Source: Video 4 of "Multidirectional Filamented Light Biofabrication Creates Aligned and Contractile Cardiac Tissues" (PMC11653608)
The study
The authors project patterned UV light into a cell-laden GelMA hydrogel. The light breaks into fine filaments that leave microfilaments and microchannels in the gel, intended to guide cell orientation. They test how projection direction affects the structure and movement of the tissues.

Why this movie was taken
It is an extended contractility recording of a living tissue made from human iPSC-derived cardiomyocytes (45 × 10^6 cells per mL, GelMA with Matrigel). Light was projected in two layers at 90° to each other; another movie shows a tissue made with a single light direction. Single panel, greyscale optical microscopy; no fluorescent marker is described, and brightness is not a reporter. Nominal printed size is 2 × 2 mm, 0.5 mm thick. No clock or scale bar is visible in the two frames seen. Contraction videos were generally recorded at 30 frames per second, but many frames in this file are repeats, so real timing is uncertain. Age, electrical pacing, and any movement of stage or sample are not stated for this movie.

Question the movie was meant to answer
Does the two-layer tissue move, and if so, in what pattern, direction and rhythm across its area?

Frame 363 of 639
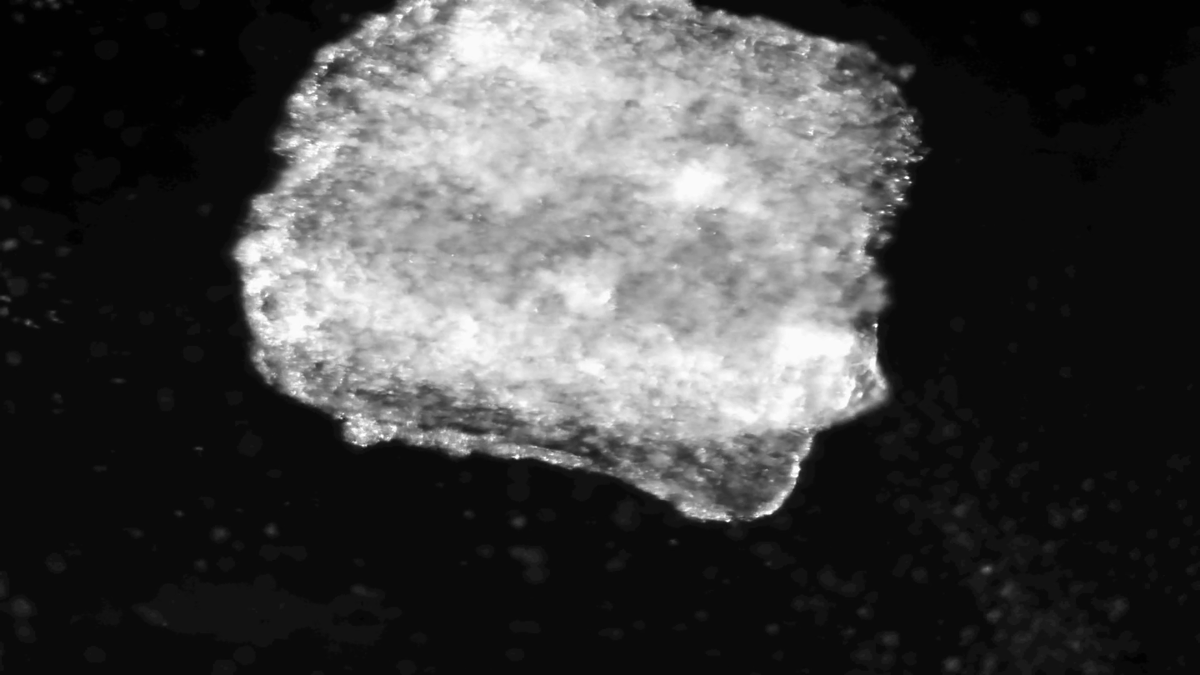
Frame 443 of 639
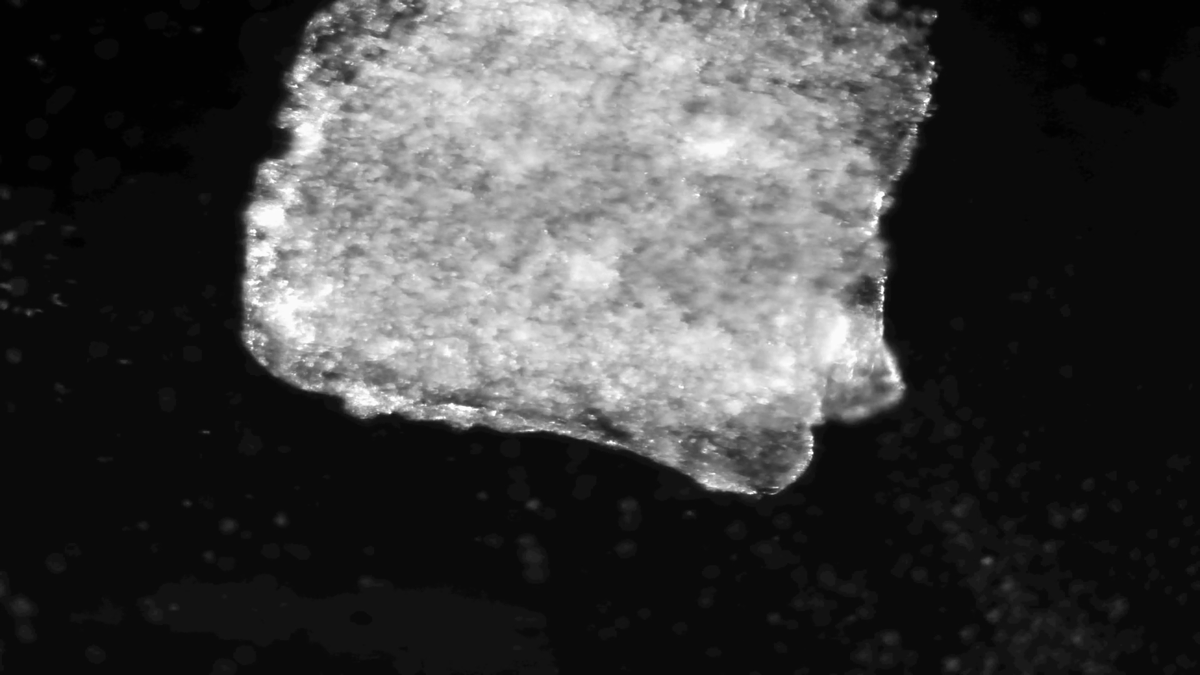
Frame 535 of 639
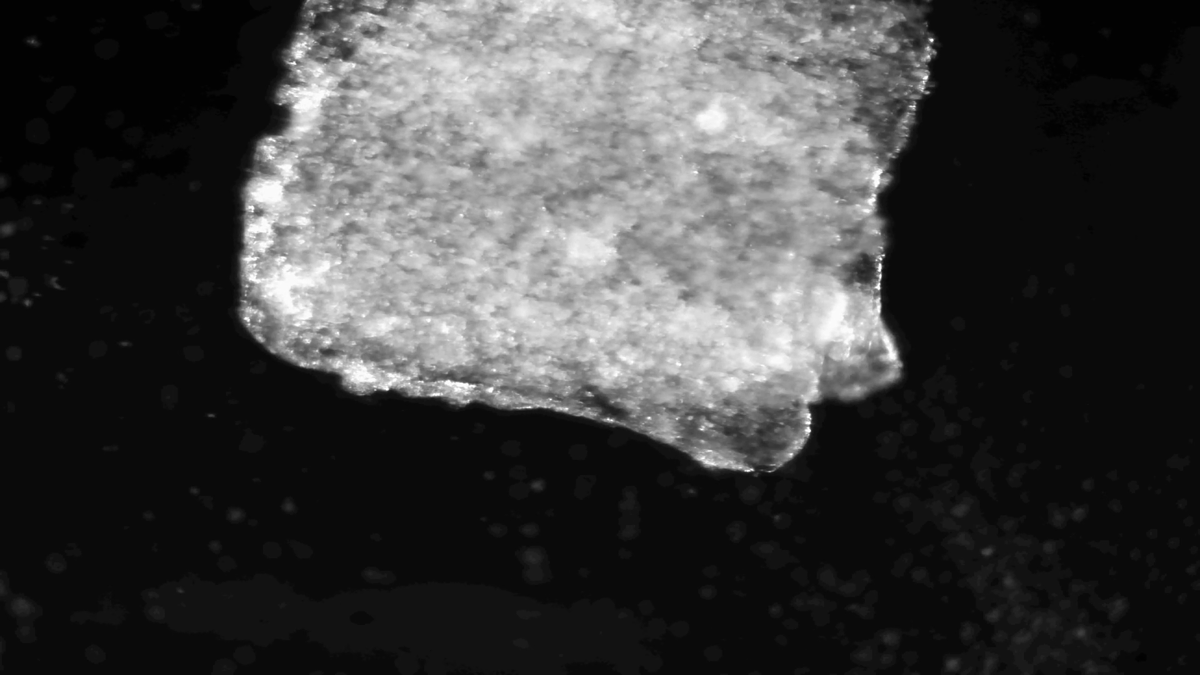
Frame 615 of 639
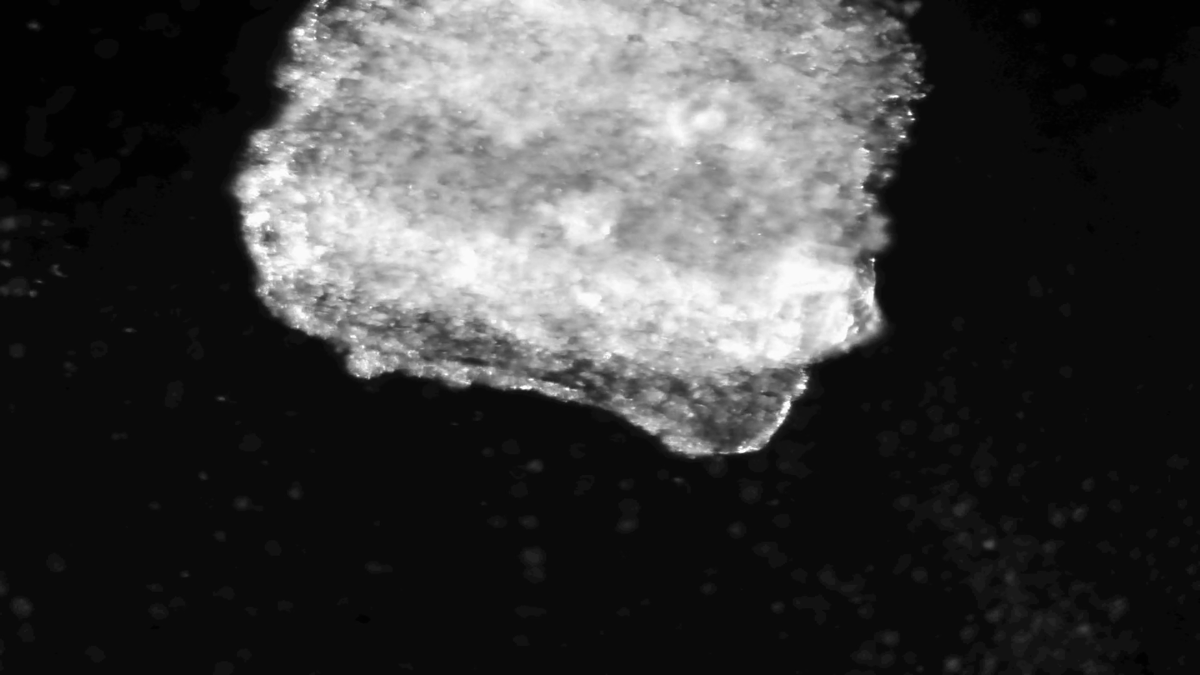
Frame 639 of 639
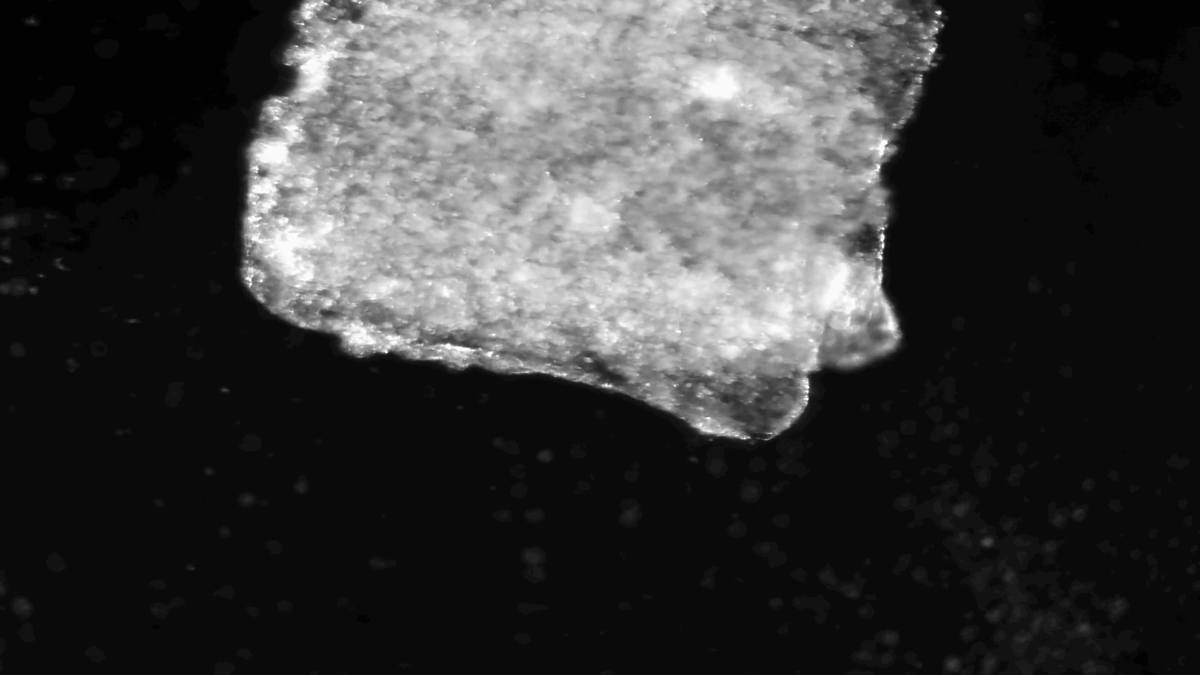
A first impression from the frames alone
Specks behind the tissue swing back and forth along the grain but ratchet forward across it. In the close-ups specks behind the rim move along the grain when the sheet contracts and return when it relaxes (frames 402, 420, 438; 602, 615, 639), yet their shift toward the tissue is not undone. By eye, one speck covers roughly four fifths of the tissue's own travel between the rests at 402 and 602, while another farther toward the rounded corner covers about half. Specks at the far side hardly move. Such graded motion does not fit a rigid stage shift. The specks may be entrained in a wake, tethered to a soft film towed by the tissue, or carried by an outside pulsed flow that also carries the tissue.

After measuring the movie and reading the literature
Beating tissue drags drifting specks along with it
As a beating sheet of lab-grown human heart tissue steps forward in each of nine beats, all 21 mobile specks measured behind it move the same way during the stroke, less the farther back they are, while other specks in the same view, some of them beside the tissue, stay still.

What cannot be tested comes first. There is one two-layer tissue, no tracer beads, no height for any speck and no check of tilt or flow in the dish. The cause of the tissue's travel therefore stays open.

What is seen is clear. The beating sheet steps 14-22 px up the frame in nine of nine beats. Behind it I followed 21 mobile specks through 162 speck-beats. In all 162 the forward move was larger in the stroke than at rest, 11.4 px against 1.1 px on average, and all 21 specks lagged the tissue. Specks nearer the rim were carried farther (rho -0.81, one point per speck). With still specks included, the median share of the tissue step is 0.87 within 40 px and 0.40 at 120-160 px. Elsewhere 32 specks stayed still, so the stage did not shift.

The first reader's description needs three changes. The sideways swing does not cancel: rear-left specks end up to 74 px inward. The forward move can begin with a step back, 7-10 px in one speck. And the specks at the left are mostly in a slow continuous creep, which explains 8.4 of their 9.0 px per beat, against 2.4 of 12.7 behind the tissue.

I compared simple flow models, holding out whole specks. Flow from a pushed body predicted motion best, R2 0.75 raw and 0.61 after removing creep. Uniform shift scored 0.66 and 0.33, pull toward the rim 0.33 and 0.47. Much remains unexplained, and adding a floor did not help. Fluid drag is the best reading, at about 75%. A patchy towed film, or a current timed with the beat, is still possible.

Two results speak against simple self-propulsion as the whole story. Some left specks average about 0.23 px per frame, close to the tissue's 0.28. And the one independent comparison, a directional tissue, did not travel, though specks around it drifted and wobbled with the beat. That same result shows a drift of that size need not carry a tissue, but one tissue cannot show that two-layer printing causes travel.

The paper describes twisting. In the passages and figures I opened, including Figures 5, S11 and S12, I found no account of net travel or specks. Carriage of particles by moving bodies is known, for example by algae. What is left as new is a measured example around one beating heart-tissue sheet.

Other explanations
1. Outside current carries specks and tissue (about 12% for near-rim steps). For: creep in the same direction continues at rest; some left specks travel up to 145 px in the movie, about 0.23 px/frame, close to the tissue's mean of about 0.28; the uniform model alone reaches held-out R2 0.66 on raw motion. Against: it falls to 0.33 once creep is removed; rear specks move 11.4 px in the stroke against 1.1 at rest; in Video 3 some specks drift about 0.25 px/frame while the tissue shifts 0-1 px between rests at frames 19 and 693. A current pulsed exactly with the beat is not excluded.
2. Soft film or strands towed by the tissue (about 12%). For: fractions near 0.9 close to the rim; after creep removal, pull-to-rim (0.47) beats uniform shift (0.33). Against: 11 of 87 speck-beats within 80 px are still, the mean rest traces show no spring-back, and point-force flow fits better (0.61). A patchy film at one height is not excluded.
3. Stage or camera shift (under 1%): 32 specks stay still.
4. Compression artefact (under 2%): dark blocks change level and dim specks may freeze in place, but bright specks follow smooth paths.
5. Gravity slide of the tissue in steps: changes the cause of its travel, not the drag; untested.

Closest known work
Nearest opened: PMC4992151 (found passages read). Swimming Chlamydomonas carry micron-sized beads along, and wake capture and Darwin drift are discussed. Same: a self-moving body carries passive particles. Differs: micron-scale algae and rare close encounters, not a millimetre tissue moving in steps. Left as new: the measured gradient of carriage behind one beating cardiac sheet, from debris in an existing movie.
PMC11653608 (opened): source; twisting, not travel or drag.
PMC7644077 (found passages only): small cell movements and movements induced around them; no net transport.
PMC5510807 (abstract only): beads in flow made by beating cilia; different actuator.
PMC9417571 (abstract only): scaffolded biohybrid walkers; no tracer flow in the abstract.
Searches reached titles and abstracts of open papers only; well-known cardiac swimmers did not come up, so absence there means little.

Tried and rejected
That all ratcheting is beat-driven: rejected, creep explains 8.4 of 9.0 px per beat in 15 left specks. Uniform shift, pull to rim and parallel drag: all below point-force flow on held-out specks, raw and creep-corrected. Floor-bounded flow did not improve the fit, and a uniform flow added to the point force hardly did (0.678 against 0.673). The first distance table left out still specks; repeated with them included, only the farthest bin changed much, 0.34 to 0.14. First Video 3 control ran out of memory, repeated in a check. Video 3 tracks: 40 of 248 moved over 8 px, and 96 of 248 passed a loose wobble threshold that may include rim and noise, so no count of beat-linked specks is claimed there.

